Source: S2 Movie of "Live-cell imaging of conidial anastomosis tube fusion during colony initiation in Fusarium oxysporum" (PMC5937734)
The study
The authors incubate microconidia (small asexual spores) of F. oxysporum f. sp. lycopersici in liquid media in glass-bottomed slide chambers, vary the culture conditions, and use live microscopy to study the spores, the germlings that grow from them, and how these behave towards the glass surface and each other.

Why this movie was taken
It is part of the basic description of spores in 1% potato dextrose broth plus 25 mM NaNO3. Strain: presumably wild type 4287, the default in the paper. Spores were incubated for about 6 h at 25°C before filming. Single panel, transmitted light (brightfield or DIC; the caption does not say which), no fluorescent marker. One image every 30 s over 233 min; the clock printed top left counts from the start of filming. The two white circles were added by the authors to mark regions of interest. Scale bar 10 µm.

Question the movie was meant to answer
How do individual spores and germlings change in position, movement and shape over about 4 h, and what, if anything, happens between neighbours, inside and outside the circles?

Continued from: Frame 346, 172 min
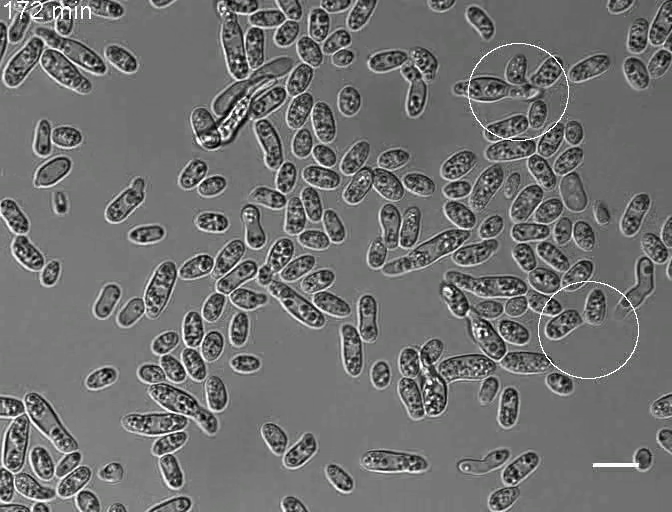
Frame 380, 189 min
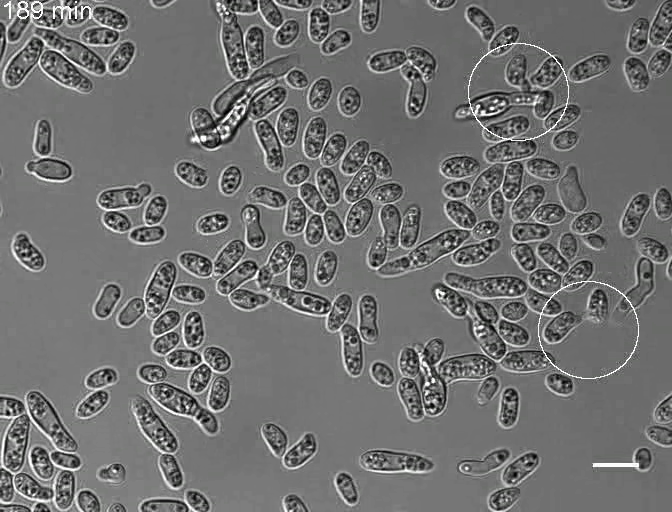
Paired outgrowths develop in both circles. In the lower circle, the drawn-out end of one resident keeps touching its partner until about 181 min. By 189 min a gap of 1–2 µm has opened between the bodies and is spanned by faint, narrow processes. In the upper circle, a narrow stub from the left resident, met by its partner's tip, reaches the side of the tapered conidium's neck. As that conidium's body swings down, the stub spans the small gap that opens, so the contact is not simply lost. Both arrangements look like conidial anastomosis tubes meeting; open cytoplasm cannot be seen.

Polar outgrowth also strengthens. The large conidium between the central and right-hand groups extends its narrow end by about 1.5–2 µm, and the long smooth cell and bottom-edge conidium gain about 1 µm. The tethered smooth spore, which had been swivelling, pushes out a small constricted knob. The pale cell below the upper circle grows a nub about 2 µm long from about 181 min, so it is alive despite its sparse contents.

In the central group, a necked conidium turns about its narrow tip, which lies against the tips of two neighbours. The long conidium at lower left swings off the necked cell's side.

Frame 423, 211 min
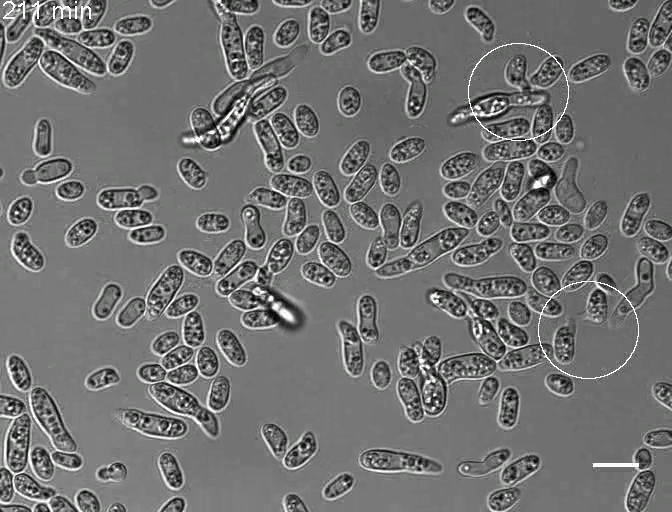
The lower-circle residents now part bodies but stay in touch through their outgrowths. One swings upright between about 193 and 200 min, and its body ends roughly 3–4 µm from its partner. Throughout, a narrow process from the partner, about 1.5–2 µm at 198 min and 3 µm by 206 min, meets a short stub on the swinging cell. Growth of tubes between touching cells would push them apart in this way, as another recording of this species shows, so this is probably a pair of conidial anastomosis tubes. Fusion is not shown. In the upper circle, the stub joining the left resident, its partner's tip and the tapered neck persists.

Polar growth continues elsewhere. The knobbed rod's bump enlarges into a lobe about 1.5 µm longer, and the tethered smooth spore enlarges its constricted knob. The bottom-edge conidium and long smooth cell advance about 2 µm, the pale cell's tube reaches nearly 5 µm, and the tapered conidium extends farther at both ends.

In the central group, the necked conidium lifts its broad end between about 193 and 200 min, pivoting on the narrow tip that meets two neighbours' tips. Adhesion or joining there, or a push from growing tips, could explain it.

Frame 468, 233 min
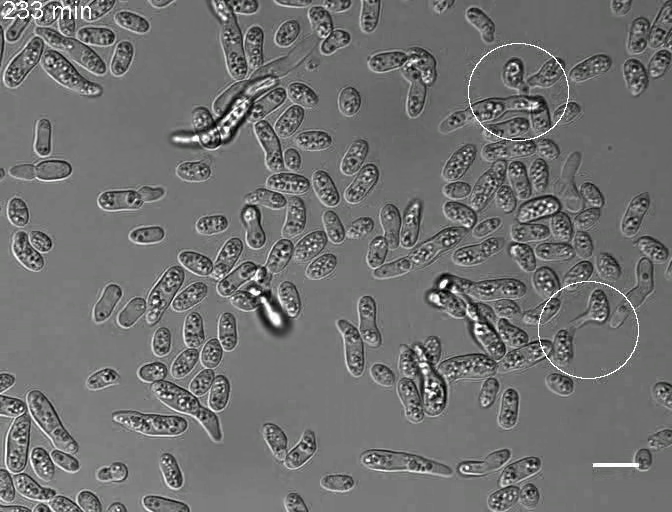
Germination is now unmistakable, and several cells extend from one pole. The knob on the tethered smooth spore becomes a short tube, about 2 µm longer, and the spore no longer swivels. The bottom-edge conidium and the long smooth cell gain about 2 µm and 3–4 µm at their tips while their bodies stay put, as expected when secretory vesicles feed one growing apex. The pale cell's tube reaches about 6 µm. The knobbed rod's lobe gains about 1.5 µm, and the tapered conidium's second extension about 2 µm, although its body also levels.

In the lower circle, the partner's process lengthens gradually to 4–5 µm and still reaches, or nearly reaches, the stub on the other resident. In the upper circle the left resident tips up and turns refractile, exposing a narrow stalk where its outgrowth meets its partner's drawn-out tip beside the tapered neck. Thin outgrowths converging between small spores fit conidial anastomosis tubes, which this species forms in nitrate-supplemented medium [PMC8780837]. Brightfield cannot show open cytoplasm, so fusion is unproven.

Most small spores remain ungerminated, but most now stay in place and only a few still wander.

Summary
Microconidia have no motility, so currents and Brownian motion move them until they adhere; they then germinate by secreting wall and membrane at one or two poles. Adhesion builds up over the movie. Early on, about 38% of cell steps between frames exceed 1 µm; by the end about 8% do, and the share of cell-covered area vacated in 5 min falls from about 30% to 6%. Cells still moving drift slightly in one common direction, as a weak current would cause. Outgrowth starts early but slowly: one rod has a polar knob by 37 min and an upper-cluster conidium a bump by about 60 min. The long smooth cell of that cluster grew from about 13 µm at 0 min to about 28 µm at 233 min, gaining roughly 3, 4 and 8 µm over 0–94, 94–153 and 153–233 min, so its tip accelerated. The knobbed rod began its tube at 116–124 min while still swinging, so germination did not require rigid attachment. Most small spores had no germ tube at 233 min.

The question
Movement, progressive anchoring and shape change are clear, and both circles show neighbours growing toward each other. In the lower circle, one small resident draws out a point that touches its partner by about 170 min. From about 186 min the bodies part, but narrow processes from both keep meeting while one body swings round between 193 and 206 min, and the partner's process reaches 4–5 µm by 233 min. In the upper circle, the left resident forms a stub by about 150 min; the pair's narrow ends converge against the tapered conidium's neck by 172 min and stay together to the end as a short stalk. These are probably conidial anastomosis tubes, which this species forms alongside germ tubes in nitrate-supplemented medium [PMC8780837]. Brightfield reveals neither open cytoplasm nor transfer, so fusion is not demonstrated. Most other contacts were reversible.

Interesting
1. Long germ tubes arise mainly from large conidia, whereas the small residents in the circles produce short, thin outgrowths aimed at a neighbour. Proximity may decide which structure a small spore makes. Moderately sure of the pattern, not of the cause. Test by plating spores at graded density and scoring both structures.

2. Several spores swivel about one point before germinating, and a tethered smooth spore stops swivelling after its knob appears at about 172–185 min. Adhesive may be deposited locally, then spread with growth. The tethering is fairly secure; its link to polarity is a guess. Test with labelled lectins, polarity markers and gentle flow.

3. Some cells are displaced or lifted: the lower-circle resident swings away as processes lengthen, and a necked conidium lifts between about 193 and 200 min, pivoting where three tips meet. Growing tubes may push their owners apart, as in another recording of this species. I am confident about the movement, less about its cause. Test with wall-stained confocal stacks, and with mutants unable to form anastomosis tubes.

